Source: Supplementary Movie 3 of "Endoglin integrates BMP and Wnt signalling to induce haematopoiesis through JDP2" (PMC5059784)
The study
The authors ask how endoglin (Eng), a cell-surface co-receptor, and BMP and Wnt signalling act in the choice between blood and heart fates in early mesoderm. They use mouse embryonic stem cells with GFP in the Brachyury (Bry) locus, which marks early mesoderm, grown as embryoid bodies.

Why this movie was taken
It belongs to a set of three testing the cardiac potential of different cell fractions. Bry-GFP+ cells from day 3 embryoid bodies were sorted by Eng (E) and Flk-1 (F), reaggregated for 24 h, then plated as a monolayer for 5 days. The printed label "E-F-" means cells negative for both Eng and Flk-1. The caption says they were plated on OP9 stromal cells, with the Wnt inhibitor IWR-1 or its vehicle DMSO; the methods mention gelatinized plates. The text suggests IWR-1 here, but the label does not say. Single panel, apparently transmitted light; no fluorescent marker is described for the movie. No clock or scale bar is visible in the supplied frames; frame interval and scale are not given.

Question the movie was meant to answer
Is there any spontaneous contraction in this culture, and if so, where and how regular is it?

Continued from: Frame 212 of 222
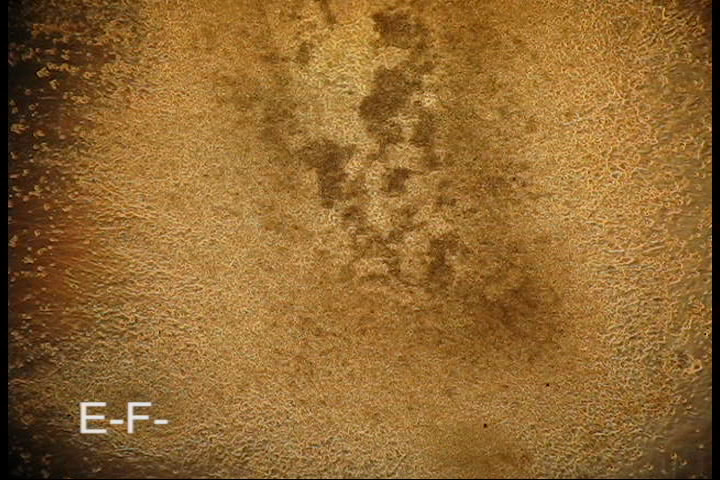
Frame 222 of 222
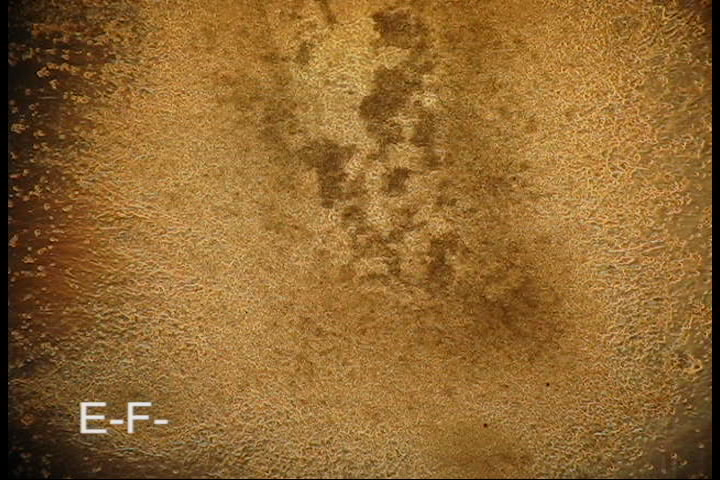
The E-F- culture ends with its beating patch relaxed again. The flanks reach their resting separation by about frame 215 and no sixth contraction begins by frame 222, which fits a rhythm of about 48 frames. The masses, the streaked cells and the rounded bodies never shortened with the patch.

The movie therefore holds five weak, regular contractions of one focus in the thin sheet beyond the tapered end of the masses. Spontaneous pacing, full release and shared shortening make a small group of cardiomyocytes the likeliest source. They may descend from double-negative mesoderm that matured late, or from a few endoglin-bearing cells carried through the sort; skeletal or other contractile cells remain possible. Troponin T staining, calcium imaging and a purity check of the sorted fraction would decide. Most of the sheet does not visibly contract, so even if this is heart muscle, its yield in this field is low.

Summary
The culture descends from Brachyury+ mesoderm that lacked Eng and Flk-1 at sorting. It forms a dense, nearly continuous sheet with thick masses in the middle and parallel streaked cells at one margin. Most of the sheet is mechanically quiet, but one patch in the thin, smooth layer just beyond the tapered end of the masses contracts and releases five times, with shortest points near frames 10, 57, 106, 156 and 204. In each event, cells on opposite flanks move toward the same focus and approach by about half a percent of their separation, too little to notice by eye. Each contraction, including release, takes about 15 frames and is followed by full rest. Small shifts of the whole field, chiefly before frame 38, near frame 152 and after frame 190, move everything equally and are not contraction. The likeliest source is a small, coupled, spontaneously paced group of cardiomyocytes pulling on passive, anchored neighbours.

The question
Yes: there is weak spontaneous contraction, at one focus, and it is regular. The gaps between beats are 46–50 frames, varying by about three percent. Real times are unknown; at ordinary video rate, a guess, that is 31–37 beats per minute, near the roughly 40 reported for day 8 mouse stem cell cardiomyocytes (PMC10814988). In the companion movies, an E+F- culture beats more than twice as often per frame, every 17–18 frames, and with about three times the displacement, while unsorted cells show no rhythmic patch. The captions report beating only in E+F- cultures treated with IWR-1; at this size the E-F- beat would escape scoring by eye. The movie therefore supports a large difference between these fractions, but not a complete absence of contraction here. It does not identify the cells, show that missing Eng caused the weakness, or label whether IWR-1 was present.

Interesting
The beating focus lies in the smooth sheet, not in the thick masses. I am confident of the place and rhythm, less so of the cell type. The cells could be late-maturing double-negative mesoderm, a few endoglin-bearing cells carried through the sort, or non-cardiac muscle. Troponin T staining at the focus, calcium imaging and a purity check of the sorted cells would separate these.

After each beat, the flank facing the streaked margin recoils slightly past rest and then settles. This is probably elastic recoil of the stretched sheet. Laser cuts around the focus would test it, and would show whether the pull is weak because few cells contract or because their neighbours resist.

Streaked cells align in parallel at one margin but do not shorten with the patch. They could be stromal or smooth-muscle-like cells under tension, or merely crowded; staining for α-smooth muscle actin and an OP9 marker would identify them.

